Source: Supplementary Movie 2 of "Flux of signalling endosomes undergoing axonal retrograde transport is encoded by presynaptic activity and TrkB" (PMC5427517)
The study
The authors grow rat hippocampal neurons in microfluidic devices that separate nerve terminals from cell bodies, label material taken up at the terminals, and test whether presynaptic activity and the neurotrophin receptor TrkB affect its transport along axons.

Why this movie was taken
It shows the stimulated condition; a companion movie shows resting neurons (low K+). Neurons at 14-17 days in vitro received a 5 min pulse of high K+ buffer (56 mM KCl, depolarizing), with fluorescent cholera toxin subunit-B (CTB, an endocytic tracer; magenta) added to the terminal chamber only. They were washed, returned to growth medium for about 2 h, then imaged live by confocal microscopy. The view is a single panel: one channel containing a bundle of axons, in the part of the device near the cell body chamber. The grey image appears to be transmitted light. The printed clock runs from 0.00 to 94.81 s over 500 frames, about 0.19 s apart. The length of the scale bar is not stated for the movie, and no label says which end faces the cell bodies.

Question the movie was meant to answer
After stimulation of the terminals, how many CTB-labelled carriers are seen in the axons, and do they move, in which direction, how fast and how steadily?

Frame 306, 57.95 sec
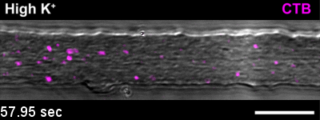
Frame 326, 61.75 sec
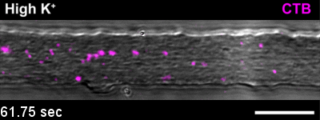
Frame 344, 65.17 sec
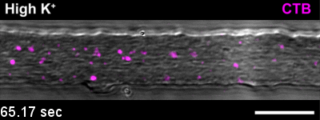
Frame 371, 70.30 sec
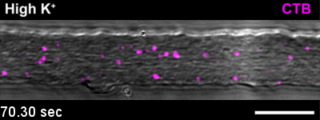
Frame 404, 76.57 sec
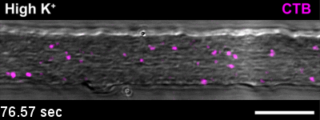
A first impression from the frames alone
Bright carriers repeatedly reach the same parked punctum and then dim there. Seen: a small CTB punctum stays at nearly the same place from about 44 s. A bright carrier lies almost on it at 59.47 s, yet only the small punctum is evident at 61.75 s. A second bright carrier reaches this spot near 72-73 s, slips back, returns by 78.47 s, is still there at 81.13 s and is replaced by a weak signal at 81.5-84 s. Other carriers pass the spot intact. Inference: two fadings at one place could mean an axon dips out of focus or crosses there. More interestingly, a stationary organelle (lysosome-like, or at an en passant bouton or branch point) could capture carriers. The parked punctum does not obviously gain signal, which favours loss of focus over fusion.

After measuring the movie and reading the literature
Carriers dim past a parked spot, then reappear
Two bright transport carriers that seem to vanish at a parked spot are seen moving on past it; they fade over a short stretch of the bundle, probably because it is out of focus, and bright carriers reappear beyond it, just as two earlier carriers did before anything was parked there.

The cause of the fading cannot be proved from this movie: there is no z-stack, and spot width gave no clear sign of blur. What can be settled is whether the carriers stop at the parked punctum. They do not: 2 of 2 are seen leaving it.

The parked punctum is not a resident structure. It is a carrier that entered from the left and stopped at about 43 s near x 57. Both later carriers reach it. The first overlaps it for about 1.5 s and then splits off to the right. The second touches, slips back some 6 pixels, returns, waits, and also splits off at about 82 s. Each dims within a few frames, which is why sampled stills show only the small punctum.

Bright spots then reappear further on. The first carrier is very faint from x 72 to 89 and reaches at least its original brightness by x 142. The second recovers only partly, from x 109 to 126. A spot was found in 12 of 20 frames of the dim stretch for the first and only 4 of 21 for the second, so their continuity there is inferred from steady speed.

The best control lies earlier in the movie. Two carriers took this path before anything was parked. One, detected in 16 of 17 frames of the dim stretch, fell from about 4050 to 220 counts and recovered to about 3080. The other shows the same pattern but was detected in only 1 of 10 frames, and began to fade a little earlier. In that period bright spots vanish at x 70-100 in this lane while the neighbouring lane has them. The fading thus belongs to the stretch, not to the punctum. Being out of the focal plane is the likely cause; some of the lane's emptiness is carriers switching lanes.

The punctum did not brighten after either visit (1399 to 977; 611 to 389), though its steady decline could hide a small gain.

In 3 other movies I found no carrier ending at a parked punctum; the one candidate checked closely was carriers passing at another height.

The source passages and figures examined report stalls in general, not these encounters. Both later carriers paused at the occupied site, but one of two earlier carriers also slowed nearby, so blocking by the parked carrier is not shown; similar pausing near stationary mitochondria is known.

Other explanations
1. Capture or fusion at P: about 0.04. Against: 2 of 2 resolved leaving; P arrived during the movie and loses signal. For: D's downstream link has gaps.

2. Partial transfer or shedding at P: about 0.05. Against: no gain in P; C recovers to 3527; A and B dip without P. For: D recovers only partly, and P's steady decline could hide a small gain.

3. Spots downstream are different carriers brightening, or carriers switch lanes while fading: about 0.1. Against: B is tracked almost continuously and speeds match. For: A, C and D have gaps, axons in these channels cross (beta-tubulin in Fig. 7a), and some bright carriers leave this site on another lane at y 47-50 and stay bright.

4. Local shadow or obstruction affecting only this lane: about 0.04. Against: lane at y 50-57 is bright at the same x; a very local one cannot be excluded.

5. Motion blur: about 0.02. Against: full brightness upstream at 1.5-2.3 px/frame.

These overlap and do not sum strictly to one.

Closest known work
Nearest opened: PMC6579510 (keyword passages): 3D tracking of mitochondria in zebrafish axons; stationary mitochondria raise the chance that a passing one pauses. Same: a parked organelle and a passing one that pauses. Differs: organelle, organism, and real statistics. Left as new: only that the parked object here is a CTB carrier, with 2 events.

PMC5427517 (source, opened): same carriers; stalls and dwell, no encounters.

PMC6823667 (review, keyword passages opened): stationary cargo can impede moving cargo, citing Sood 2018 and Che 2016, which I did not open.

PMC7873188 (abstract only): pauses at microtubule ends, another reason for a shared pause site.

PMC7360120 (abstract only): ELKS1 captures Rab6 cargo at terminals; true capture, unlike here.

PMC5111058 (opened for focus terms; nothing useful). My searches returned no paper on this exact focus effect; loss of focus in single-plane imaging is general knowledge.

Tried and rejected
Repeated frames: none. Transfer to P: signal falls. Field-wide shadow: neighbouring lane bright. Blur test by spot radius: inconclusive. Lane count of a check was inflated by P at x 50-60; recounted without P and before P. K252a candidate at x=253: carriers pass at other y; the punctum's slow rise (166 to 781, then 262) began long before. Follower for carrier E locked on to P; its x 54-60 speed not used. D's earliest assisted-track points missed the spot and were ignored.

